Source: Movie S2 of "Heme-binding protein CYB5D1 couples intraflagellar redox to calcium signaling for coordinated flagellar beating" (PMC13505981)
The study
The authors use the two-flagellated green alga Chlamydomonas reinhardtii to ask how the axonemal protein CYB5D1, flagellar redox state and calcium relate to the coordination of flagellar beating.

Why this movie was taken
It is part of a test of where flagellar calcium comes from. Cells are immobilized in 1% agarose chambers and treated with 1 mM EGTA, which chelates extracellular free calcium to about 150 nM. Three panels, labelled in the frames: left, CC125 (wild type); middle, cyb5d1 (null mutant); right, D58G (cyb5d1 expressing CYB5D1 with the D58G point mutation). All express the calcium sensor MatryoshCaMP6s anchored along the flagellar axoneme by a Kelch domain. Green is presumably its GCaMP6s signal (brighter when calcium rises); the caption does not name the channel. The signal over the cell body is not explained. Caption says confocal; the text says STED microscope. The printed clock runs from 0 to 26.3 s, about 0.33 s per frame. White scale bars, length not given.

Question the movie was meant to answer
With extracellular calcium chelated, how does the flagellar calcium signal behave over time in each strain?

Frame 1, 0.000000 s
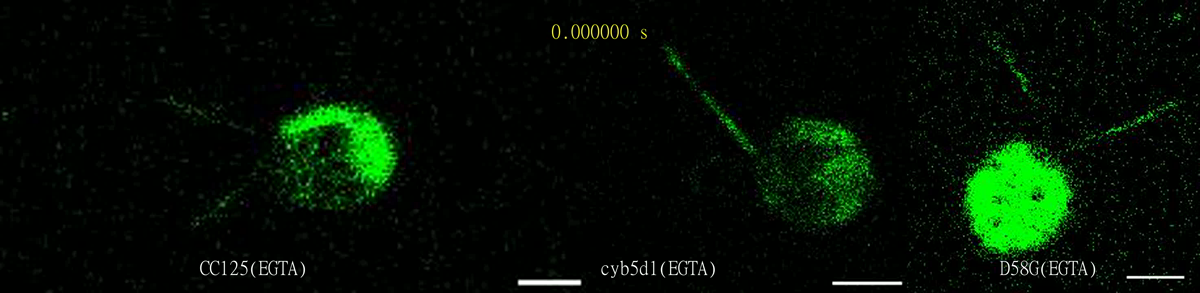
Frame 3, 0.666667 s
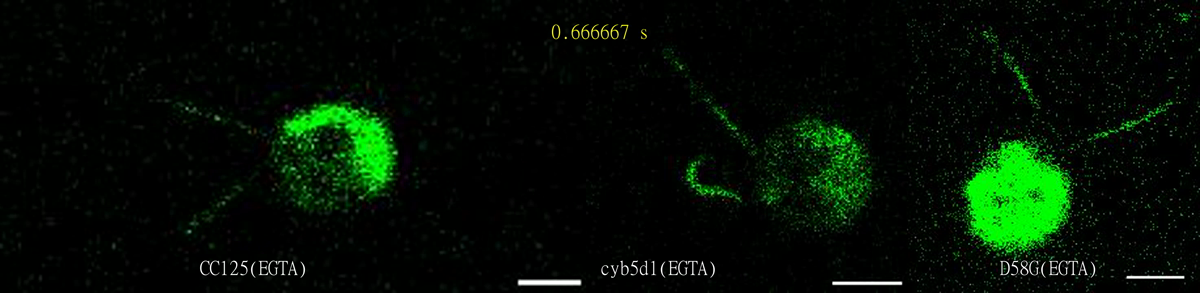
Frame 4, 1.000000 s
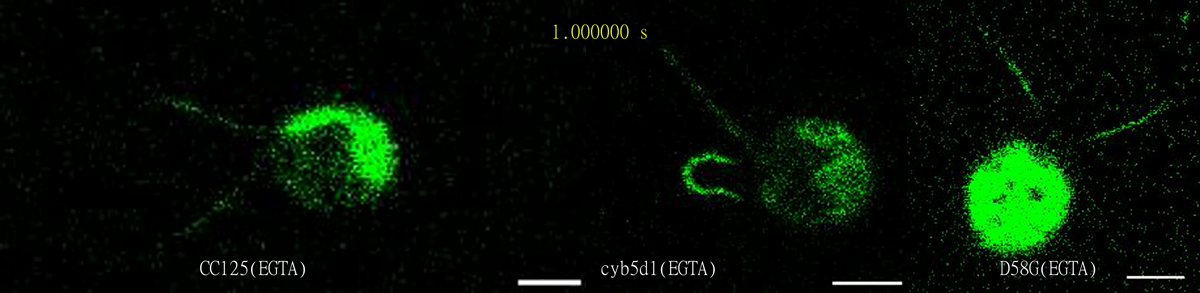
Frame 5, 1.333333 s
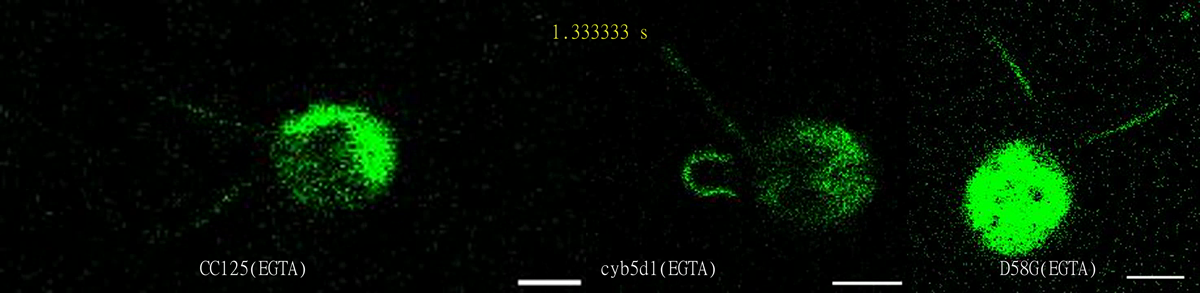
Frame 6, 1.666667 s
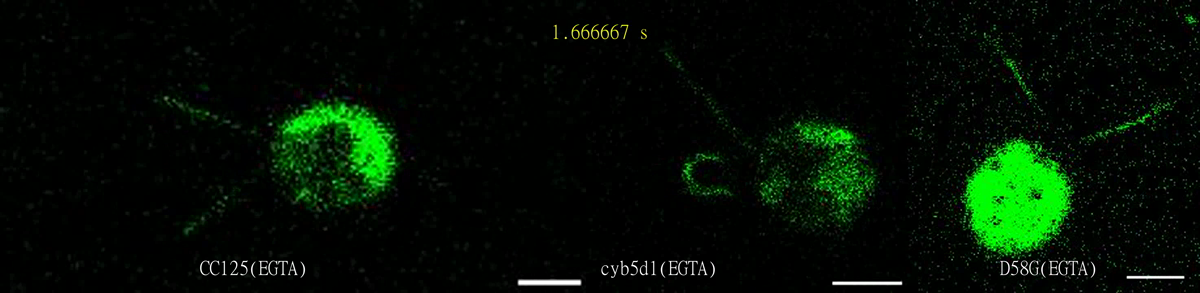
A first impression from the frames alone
Repeated one-flagellum sensor transients persist in the cyb5d1 null under EGTA. Seen: the hook lights at about 0.67, 8.33, 11.67, 15.33, 19.33 and 23.67 s. The straight flagellum lights at about 2.67, 9.0, 20.67, 23.67 and 26.0 s. Each rise fills the shaft in one or two frames and fades over about 2 s. The hook rises at 11.67 and 15.33 s get no answer from the partner. Wild-type and D58G flagella show only weak flicker up to 20 s. Known: 1 mM EGTA stopped flagellar calcium fluctuations in other Chlamydomonas cells. Inference: without CYB5D1, an excitable calcium process may run separately in each flagellum, with little dependence on outside calcium. This is the movie's intended result and comes from one cell per strain.

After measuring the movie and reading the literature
Mutant alga's flagella keep flashing calcium under EGTA
In the one mutant algal cell shown without CYB5D1, both flagella keep producing sudden calcium-sensor flashes, mostly at different times, after EGTA lowers outside calcium; the source paper reports this persistence, and earlier work reports that the two flagella fire independently.

What cannot be tested comes first: the sensor's reference channel is absent, there is one cell per strain, and main Fig. 5 could not be opened. Cause and calcium source are therefore not shown here.

What is seen is clear. In the single cyb5d1 cell under EGTA, the hook-shaped flagellum flashes six times and the straight one five. Peaks stand 3 to 19 times above the level just before. None of the four wild-type and D58G flagella passes the paper's threefold rule; their largest ratio is 1.4. Before frame 62 the straight shaft brightens without shifting or widening and the cell body stays flat, so focus and drift are unlikely. Two later events come with bending and are less secure. The sensor's calibrated range is wide enough for such rises.

Limits matter. The control panels freeze after about 20 s. The printed clock is probably slow, since Methods give 5.22 frames per second and Fig. S10E agrees with about five. Partly lit shafts at onset can come from line-by-line scanning. Wild type is also flat in Movie S1 without EGTA, and shows no large jumps in Movie S3, where the paper reports frequent spikes. Its silence here is only a moderate control.

One of five straight events coincides with a hook event, as chance predicts. That fails to show coupling but cannot prove independence, and a weak hint that the straight flagellum follows the hook (P = 0.038, uncorrected) points the other way.

The mutant spikes in five of five other movies, including both with EGTA plus a redox drug, but in S1 only one flagellum fires. 'Little dependence on outside calcium' is too strong: about 150 nM remains, and the authors report a fall of about one third.

The source states the persistence and cites this panel. PMC9891718 already reported uncorrelated spikes in the two flagella and their loss in 1 mM EGTA in a strain not mutant for CYB5D1. Two small points remain: the text says D58G spikes persist in this movie, yet none meets the threefold rule; and this null cell fires almost equally in both flagella, though the S6 cell does not. Each rests on one cell. Real, but the paper's own result, so low interest.

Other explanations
1. Focus or movement: about 4% for events before frame 62. Against: centre, width and body steady. For: the straight shaft twitches and bends at frames 64, 72-80, so 2 of its 5 events (72, 79) are less secure.
2. Non-calcium sensor change (pH, redox): about 8%. Untestable here without the reference channel; LSSmOrange is calcium-insensitive in axonemes.
3. Source of the calcium: residual influx from 150 nM or incomplete chelation about 40%, internal pool about 40%, rest unknown (inference). No BAPTA or measured free calcium found in the text read.
4. Cell-to-cell variation rather than genotype in this movie: about 15%. S1 WT is flat without EGTA (max/median 1.34, 1.24), so a quiet WT cell over 60 frames does not show EGTA block. Against: n > 11 cells in the paper; cyb5d1 spikes in 5 of 5 movies.
5. Coupling, straight following hook: mean lag 3.8 frames vs 6.9 by shift, P = 0.038 one-sided on 5 events, uncorrected for several tests; reverse P = 0.81; S5 P = 0.038, S6 P = 0.21 under other drugs. About 12%; this runs against strict independence.

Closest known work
PMC13505981 (source, opened): same movie, same persistence in the null. PMC9891718 (Ishikawa et al. eLife 2023, opened), nearest independent paper: axonemal DRC4-GCaMP spikes, fluctuations not observed in 1 mM EGTA (about 150 nM), no correlation between the two flagella of one cell. Same: sensor type, dose, uncorrelated flagella. Differs: not a CYB5D1 mutant, and EGTA stops them. PMC3555763 (Collingridge et al. 2012 abstract, opened): flagella generate Ca2+ elevations independently; no CYB5D1 or EGTA. PMC3679542 (passages opened): IFT pausing and gliding depend on EGTA-buffered calcium; no spikes in passages read. Collingridge 2013, Fort 2021 and the earlier CYB5D1 paper were seen only as citations. Left as new: only the near-equal firing (6 vs 5) of the two flagella in one EGTA-treated null cell.

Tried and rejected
Base-to-tip wave: unproven, raster scanning explains it. Hook-to-straight coupling: P = 0.038 on 5 events, several tests, not kept. Onset correlation at zero lag about 0, rank 26 of 79. Focus and drift rejected before frame 62. WT positive control: 3 large upward jumps in S4 WT, so jumps can be detected in that strain, though movement contributes; none in S1, S3, S5 or S6 WT, although the paper reports about 0.5 Hz in t-BOOH-treated WT (S3). WT silence is therefore only a moderate control. D58G: S1 right flagellum varies (max/median 2.57, autocorrelation 0.81) but has no jump over 5 MAD. WT resting signal (about 20) is above the mutant's floor (about 5); display gain may differ, so basal calcium cannot be compared. The jump-over-MAD counter misses known S5 and S6 spikes, so absence was judged from max/median.

